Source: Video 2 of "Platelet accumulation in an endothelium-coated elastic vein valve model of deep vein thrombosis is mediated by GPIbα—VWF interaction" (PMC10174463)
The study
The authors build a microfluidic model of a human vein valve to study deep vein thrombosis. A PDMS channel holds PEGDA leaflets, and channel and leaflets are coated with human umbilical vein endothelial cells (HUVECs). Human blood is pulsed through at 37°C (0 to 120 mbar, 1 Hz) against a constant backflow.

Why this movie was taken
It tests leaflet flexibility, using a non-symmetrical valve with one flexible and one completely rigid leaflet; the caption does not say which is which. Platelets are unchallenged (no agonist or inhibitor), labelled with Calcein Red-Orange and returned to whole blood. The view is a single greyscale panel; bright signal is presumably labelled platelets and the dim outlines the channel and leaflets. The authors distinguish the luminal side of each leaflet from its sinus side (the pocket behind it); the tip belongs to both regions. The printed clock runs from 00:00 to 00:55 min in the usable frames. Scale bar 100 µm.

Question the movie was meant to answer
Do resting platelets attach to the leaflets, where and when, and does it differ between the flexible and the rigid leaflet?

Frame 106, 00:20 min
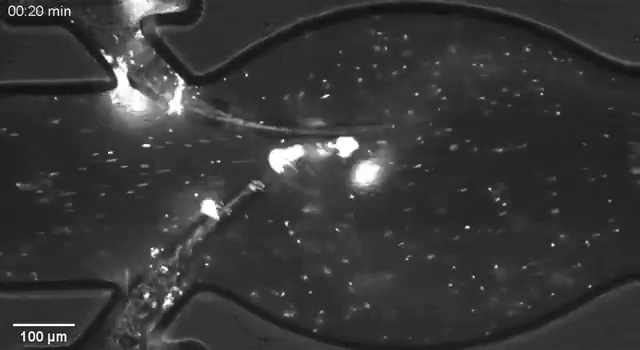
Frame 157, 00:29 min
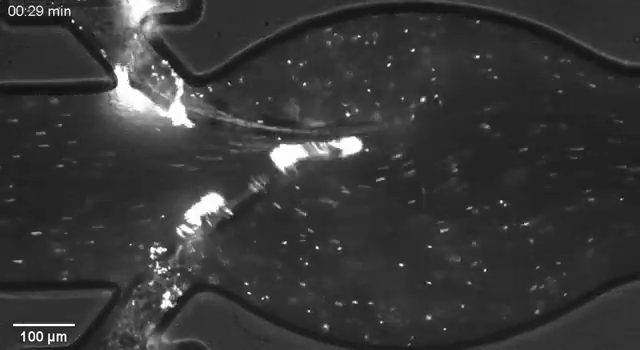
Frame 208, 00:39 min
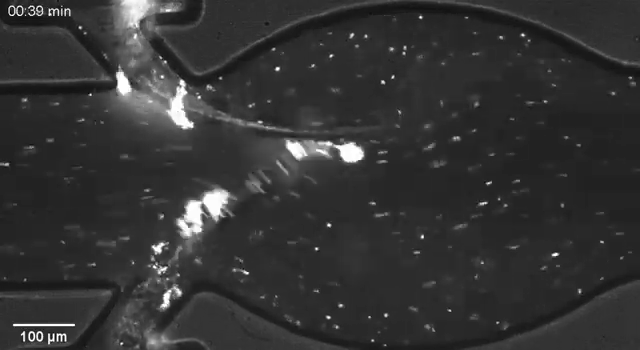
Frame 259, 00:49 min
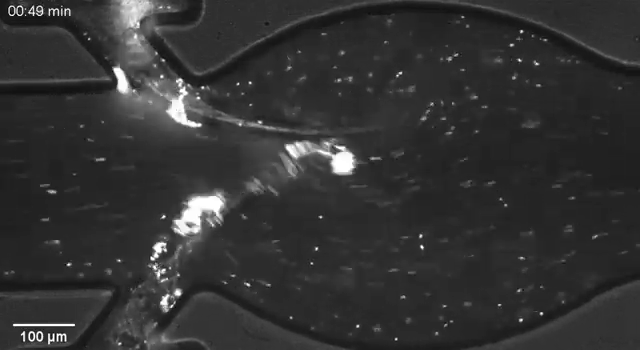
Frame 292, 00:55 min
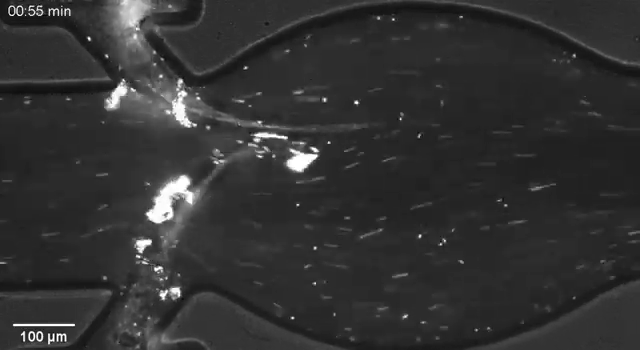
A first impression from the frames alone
Platelet load peaks and then falls: both leaflets lose deposit around the same time without an inhibitor. Seen: up to frame 183 a broad mass bulges into the inlet from the rigid root, and the flexible tip has a thick proximal mass. By frame 192, after a jump, the root mass leans upstream along the wall and the tip layer is a thin beaded line. By frame 200 most of the root mass is gone, and the kymograph band stays narrower to the end. My notes place the main root loss within one recorded jet; the tip loss fell in the gap. Established: thrombi embolise when shear exceeds their cohesion. Inference: deposits here may be self-limiting (grow, get bent, fail), or one flow disturbance in the gap loosened both. The stated question is attachment, so a reversal of load is the less expected half.

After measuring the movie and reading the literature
Platelet clumps on both valve flaps shrink
In a chip copy of a vein valve, platelet clumps on both flaps grew and then partly disappeared without any drug, which the paper itself plots as a peak followed by a gradual decrease.

First, what could not be tested: there is no z-stack, fibrin label, pump log or downstream count, and both tip losses fell in unrecorded gaps. The cause is therefore inferred.

Resting platelets build two deposits here: a mass hanging into the inlet from the root of the immobile upper leaflet, and a layer with a bulbous head on the flexible lower tip. The first reader saw both shrink near frame 190 and asked whether deposits limit themselves.

The shrinkage is real. The file is a set of short clips, with abrupt changes at 48, 96, 142, 191 and 245. Each bright clip beats with a 10-frame period, so equal phases can be compared. Root area averaged 928, 3733, 4829, 2217 and 1748 µm² across the five bright clips, at three thresholds alike. The main step is one recorded event: in 193 the mass lies upstream, in 194 the jet stretches it along the leaflet, in 195 only a stump remains (4933 to 2125 µm²). That pair is continuous, not a cut, and 29 other beat-to-beat comparisons never fell below 0.86 of the preceding beat. The root had, however, been shrinking slightly for a few beats before. Free platelets and walls stay bright and sharp. No departing fragment is resolved.

The tip differs. It lost its head at 141→142, with a free body then visible, and about a third more at 190→191. The mid-part of the same leaflet grew about threefold, so total lower-leaflet area fell only about 21%. Closed-phase haze-inclusive tip signal barely fell. 'Both leaflets at the same time' overstates it.

The best account of the root event is mechanical embolisation by the pulsing jet, about 80%. A disturbance in the gap may have contributed, although registration and beat are unchanged. One of five other movies opened, the thrombin one, shows a recorded break, in its last frames. The eptifibatide loss falls at a content change; S1 is not testable; S5 and S8 show no net fall.

None of this is new. Figure 2E plots the same rise and fall on both leaflets over 5 min, and the Discussion calls it rapid accumulation followed by gradual decrease, ascribed to too little fibrin. The group's 2020 chip paper already reported valve-tip aggregates detaching at a critical size and re-forming (PMC7497694). What remains is one detail from one chip: most of a root deposit vanished in a single beat.

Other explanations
(a) A flow or stage disturbance in the gap loosened both deposits, about 12% as main cause and not excluded as contributor. For: root posture and tip both change at 190→191. Against: walls register within about 0.2 px, beat period is unchanged, the main root loss comes after the gap. 
(b) Mass left the focal plane, about 5%. For: widefield, no z; closed-phase haze-inclusive tip signal barely fell, so this rival is stronger for the tip than for the root. Against: root haze-inclusive signal falls, free platelets, walls and mid-leaflet stay bright. 
(c) Bleaching or display scaling, under 2%: loss is local and stepwise while the mid-leaflet deposit grows. 
(d) A shared self-limiting programme in both leaflets, about 2%: not supported, since losses occur at different times and the flexible mid-leaflet gained.

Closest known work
PMC10174463 (source, opened): same experiment, same rise and fall on both leaflets, same proposed reason; gives averages, not single breaks. 
PMC7497694 (opened by keyword; same group, uncoated chip): platelet aggregate on stiff valve tips under pulsed blood 'detaches after reaching a critical size and forms again' (93 s in the example; sudden signal decay). Differs: no endothelium, symmetrical stiff leaflets, tip not root. 
PMC12687593 (search opening only, not opened): simulated reversible VWF-platelet aggregates. 
Left as new: only the location and timing of one break, at the root of an immobile leaflet.

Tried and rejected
Bleaching and global defocus; stage shift; threshold choice (150, 200, 240 agree); beat phase; a hidden cut at 194→195. A loss from both leaflets in one recorded beat: not found, the tip does not drop at 194→195 (2305 → 2150 µm², within beat variation). No leaving fragment was resolved in 194-196. S3 dropped as an independent recorded repeat after the continuity check; S1 not used because of lighting changes.

